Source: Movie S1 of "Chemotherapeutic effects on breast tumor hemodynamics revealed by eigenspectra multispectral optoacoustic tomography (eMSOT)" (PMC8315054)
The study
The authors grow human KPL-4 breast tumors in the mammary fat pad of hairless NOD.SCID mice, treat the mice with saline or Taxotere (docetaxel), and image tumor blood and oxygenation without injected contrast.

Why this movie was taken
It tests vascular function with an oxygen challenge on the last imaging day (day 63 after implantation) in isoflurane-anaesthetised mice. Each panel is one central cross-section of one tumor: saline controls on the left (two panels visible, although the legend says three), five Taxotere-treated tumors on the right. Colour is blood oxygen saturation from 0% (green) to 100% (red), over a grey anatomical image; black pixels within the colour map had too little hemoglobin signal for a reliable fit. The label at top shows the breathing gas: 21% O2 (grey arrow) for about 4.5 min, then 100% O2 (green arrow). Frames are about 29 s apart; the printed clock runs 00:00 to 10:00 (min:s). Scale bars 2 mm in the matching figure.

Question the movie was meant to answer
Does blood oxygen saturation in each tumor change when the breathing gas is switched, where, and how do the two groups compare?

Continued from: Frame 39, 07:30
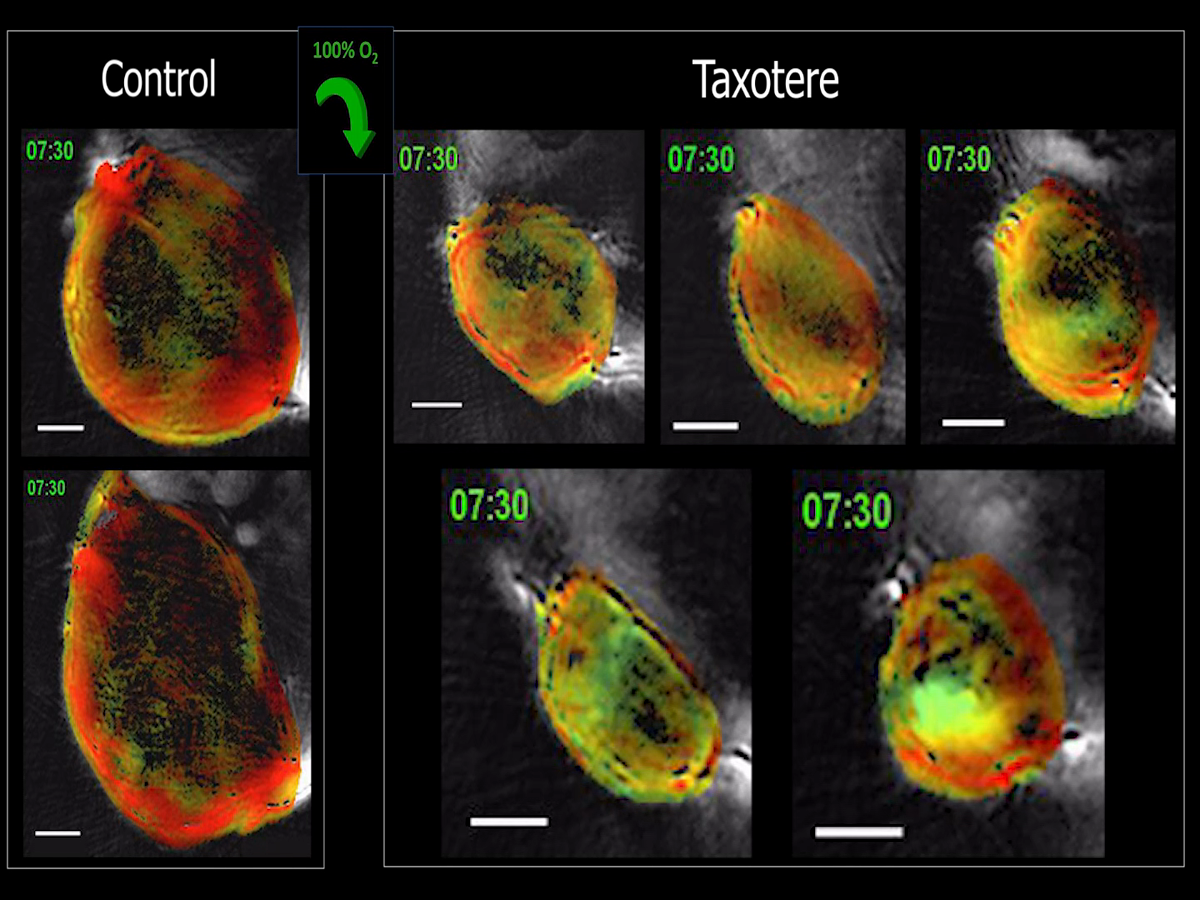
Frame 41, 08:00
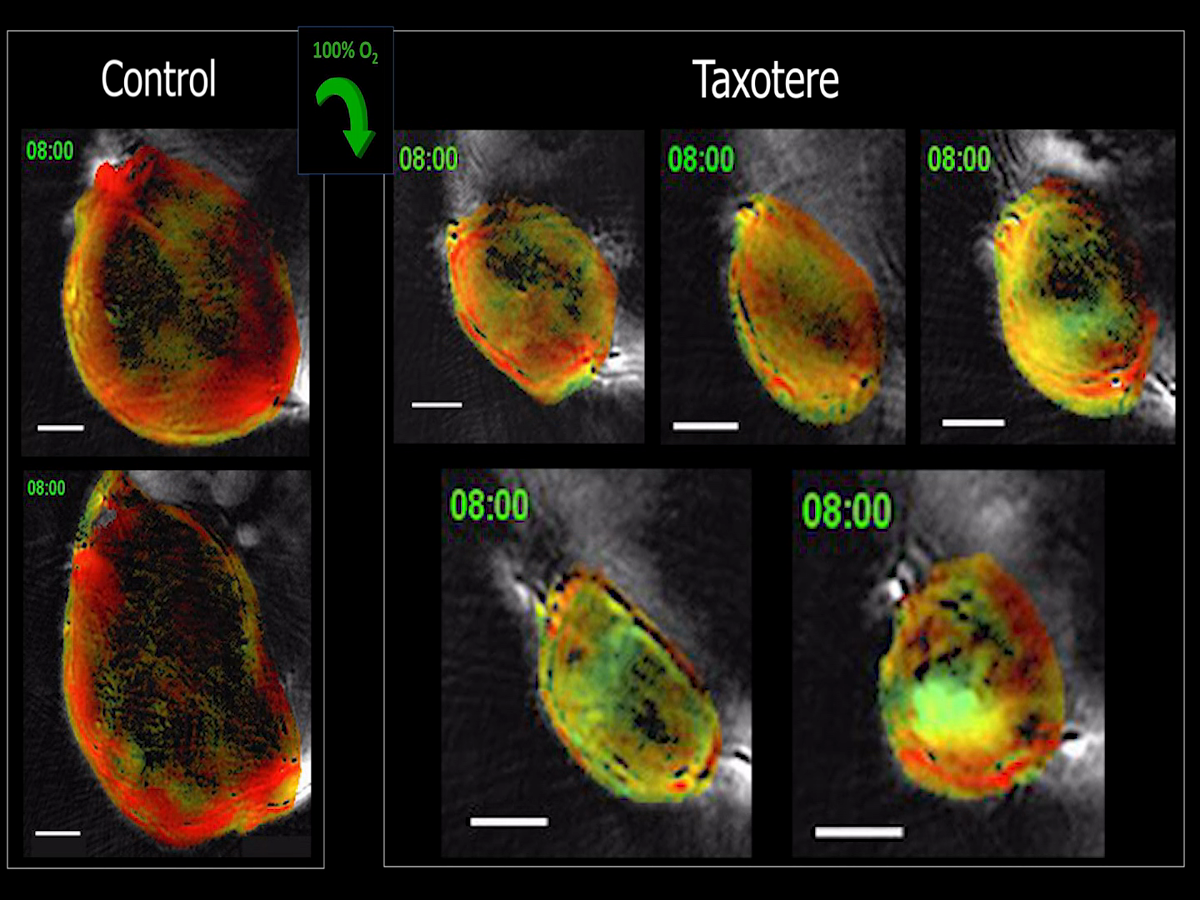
Blood oxygenation in the smaller control climbs a little further under pure oxygen: its upper margin and flank hold or gain, and some measurable core blood reads better saturated. If this lasts, more oxygen may be surviving extraction on its way inward, though the gain is small and the gaps in hemoglobin signal remain. The larger control keeps its well-oxygenated outer rim and base, with mixed saturation persisting above the base.

The treated tumors change locally. The fifth loses saturation at its top and along part of its flank, while its base stays better oxygenated beside the unchanged pocket, so its small gain at 07:30 was a brief fluctuation in flow, extraction or spectral fit. The third dips through its upper part and body-facing margin, whereas the first partly recovers along its body-facing flank. The second and fourth hold, including the fourth's desaturated core. In the treated tumors these swings rival the small oxygen response. In the controls they do not, because the rise along the rims now exceeds the variation seen on air.

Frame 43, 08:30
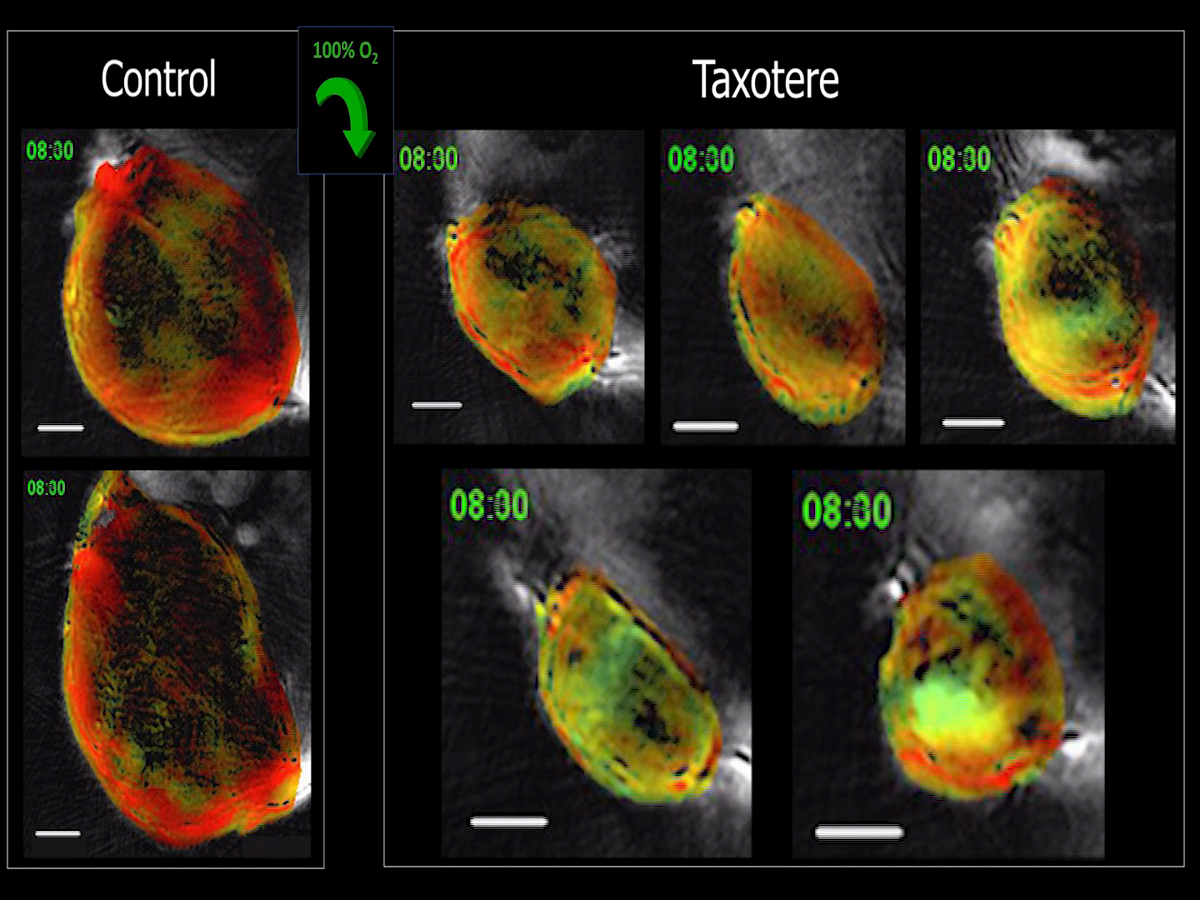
Tumor oxygenation holds near its raised level in both controls about four minutes into pure oxygen, so the extra supply to their perfused rims is being maintained. This frame interleaves 08:00 with 08:30, however, so it could hide a modest change and cannot establish a true plateau.

The smaller control keeps well-oxygenated blood along its upper margin, flank and base, and the larger control along its outer rim and base, while both cores remain short of measurable hemoglobin. The smaller control's slight core gain at 08:00 is already partly slipping, so deeper oxygen delivery remains unproven. The first two treated tumors keep their patterns, and the third's upper part and the fifth's top begin to regain what they had lost by 08:00. The fourth's core stays desaturated, as does the fifth's pocket beside its better-oxygenated base.

Oxygen still has no clear effect on these low-saturation regions, which probably exchange blood slowly or receive blood already depleted upstream, though depth-related bias remains possible.

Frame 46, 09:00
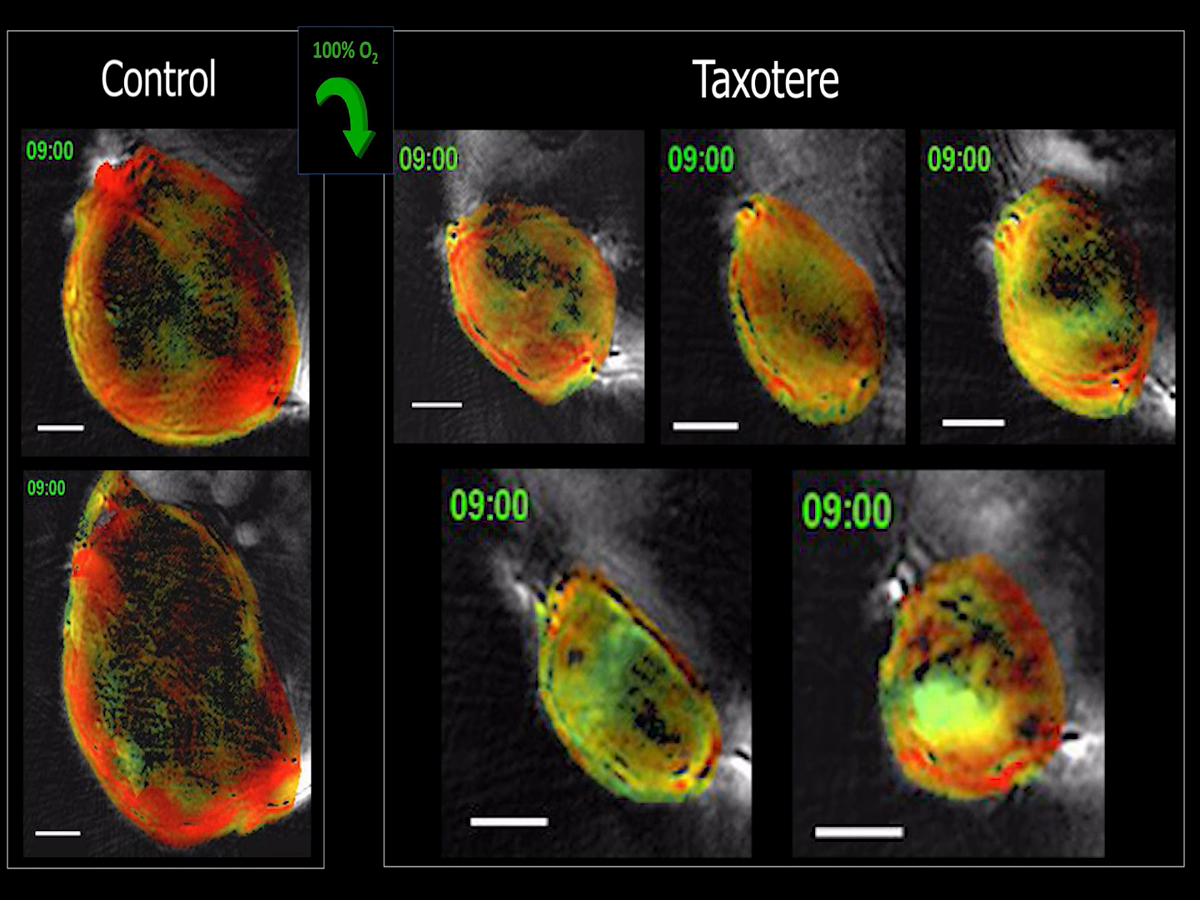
The interiors of both control tumors now hold less oxygenated blood, although the mice have breathed pure oxygen for over four minutes. In the smaller control, measurable blood in the lower core and the middle of the body-facing flank falls in saturation, while the upper margin, base and basal corner stay well oxygenated. The larger control loses saturation through its core, above the base and along its outer rim, where the same straight-edged patch seen at 07:00 reappears. Deep vessels receive blood already partly depleted upstream, so a modest fall in flow could show there early. However, fits are least secure where hemoglobin signal is sparse, and a patch returning with the same straight edges points to fitting at least as much as to flow. The smaller control's core gain at 08:00 did not last.

Two treated tumors move the other way. The first gains along both its outer rim and its body-facing flank, and the fifth along its flank and base, consistent with better inflow through connected vessels but within swings seen earlier. The second and third change little, and the fourth's outer margin dips. The fourth's core and the fifth's pocket stay desaturated.

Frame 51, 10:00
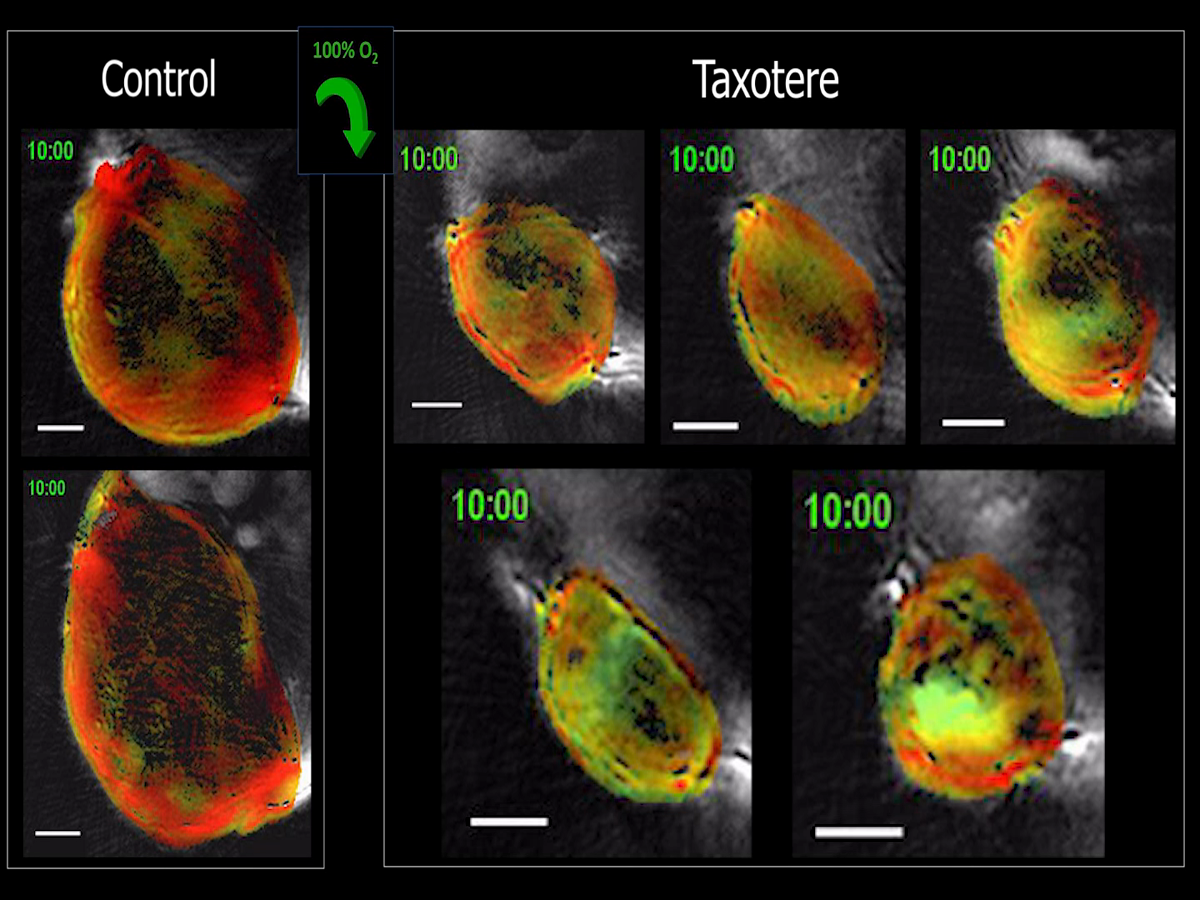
Blood in both control interiors regains oxygenation about five and a half minutes into pure oxygen, so the 09:00 loss was brief. By 09:30 the smaller control's core blood reads better saturated, as does the larger control's through its core and along its outer rim. Both hold or gain at 10:00, when the larger control reaches its highest saturation of the recording. More oxygen may now be surviving extraction on its way inward, helped by restored flow, but a smooth spectral-fit shift could also lift whole interiors. The gaps in hemoglobin signal remain, so only the measurable blood has responded.

The treated tumors end more mixed. The first dips at 09:30 and recovers at 10:00, the second and third hold slightly above their air levels, and the fourth reaches its highest overall saturation, though its core stays poorly saturated. The fifth loses saturation along its body-facing flank and upper interior, its base stays well oxygenated and its pocket remains desaturated. Oxygenation rises further in the controls, but with two visible controls and large fluctuations on air, this does not establish that docetaxel blunted the vascular response. Smaller treated tumors may also differ through size and vessel layout.

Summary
Host-derived vessels carry oxygen into each KPL-4 tumor, and surrounding cells extract it, so blood saturation reflects arterial oxygen, flow and consumption together. On air (through 04:00), the controls kept better-oxygenated rim segments around cores with little measurable hemoglobin. Treated tumors were smaller and had more measurable interior blood, some of it desaturated. Saturation swung regionally before any gas change, most along body-facing margins: the smaller control's upper flank jumped up by 01:30, dropped at 03:30 and was back at 04:00.

After the switch (100% label from 04:30), the larger control rose along its outer rim and base at 05:00, passed everything seen on air and stayed there to 10:00. The smaller control followed by 06:00 at its upper pole, rims and base, despite brief upper-flank dips at 05:00 and 07:00. Treated tumors changed less but not negligibly: the first gained sharply along its outer rim at 05:00 and kept it, the second and third held small gains, and the fourth rose slightly. The fifth gained mainly in its skin-facing rim, while its pocket stayed desaturated, as did most of the fourth's core.

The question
The movie answers this largely for these tumors. Saturation estimated from the map rises by about 8 and 12 points in the two controls, air average to 05:30–10:00 average, and by about 2–6 points in the treated tumors. Within the outer millimetre on the skin-facing side, the rise is about 12 and 15 points in controls and 4–9 in treated tumors. All seven rims therefore respond on average, but the control rims respond more; the fifth tumor's overall change is within baseline swings.

This is opposite to a simple improvement of vascular function by docetaxel. Comparing rims at similar depth makes light loss a less likely sole explanation, but two visible controls, single sections, different baselines and large size differences prevent a firm group conclusion. The movie also cannot separate oxygen delivery from consumption.

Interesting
1. Saturation swings within half a minute on constant gas, mostly at body-facing margins. The smaller control's upper flank mostly jumps between two levels, and a straight-edged patch comes and goes in the larger control's rim. Rapid cycling hypoxia in other tumors mostly runs at 2–5 cycles per hour (PMC7793090), and eMSOT fits light spectra on a coarse grid (PMC4931322), so switching fits probably explain much of this. Confidence is moderate. Repeat fits of the same raw data, with longer air-only recordings and simultaneous flow and breathing measurements, would test it.

2. The fifth tumor keeps a pocket of strong signal and low saturation beside a better-oxygenated base. It could hold pooled blood, a hemorrhage or a slow venous lake. Its persistence is secure, its cause is not. Tracking an injected intravascular dye, then matching histology to the imaged plane, would separate slow exchange from blood outside vessels.

3. Oxygen raises both control rims, but interiors differ: measurable core blood also rises in the larger control and hardly does in the smaller. A fast rim around a poorly responding, necrotic core is known from PC3 prostate xenografts (PMC5562224). Host vessels may similarly carry the response here. Confidence is moderate to high for the rim and low for the cores, where signal is sparse. Perfused-vessel labelling with CD31, pimonidazole and necrosis staining, in size-matched tumors from both groups, would test it.

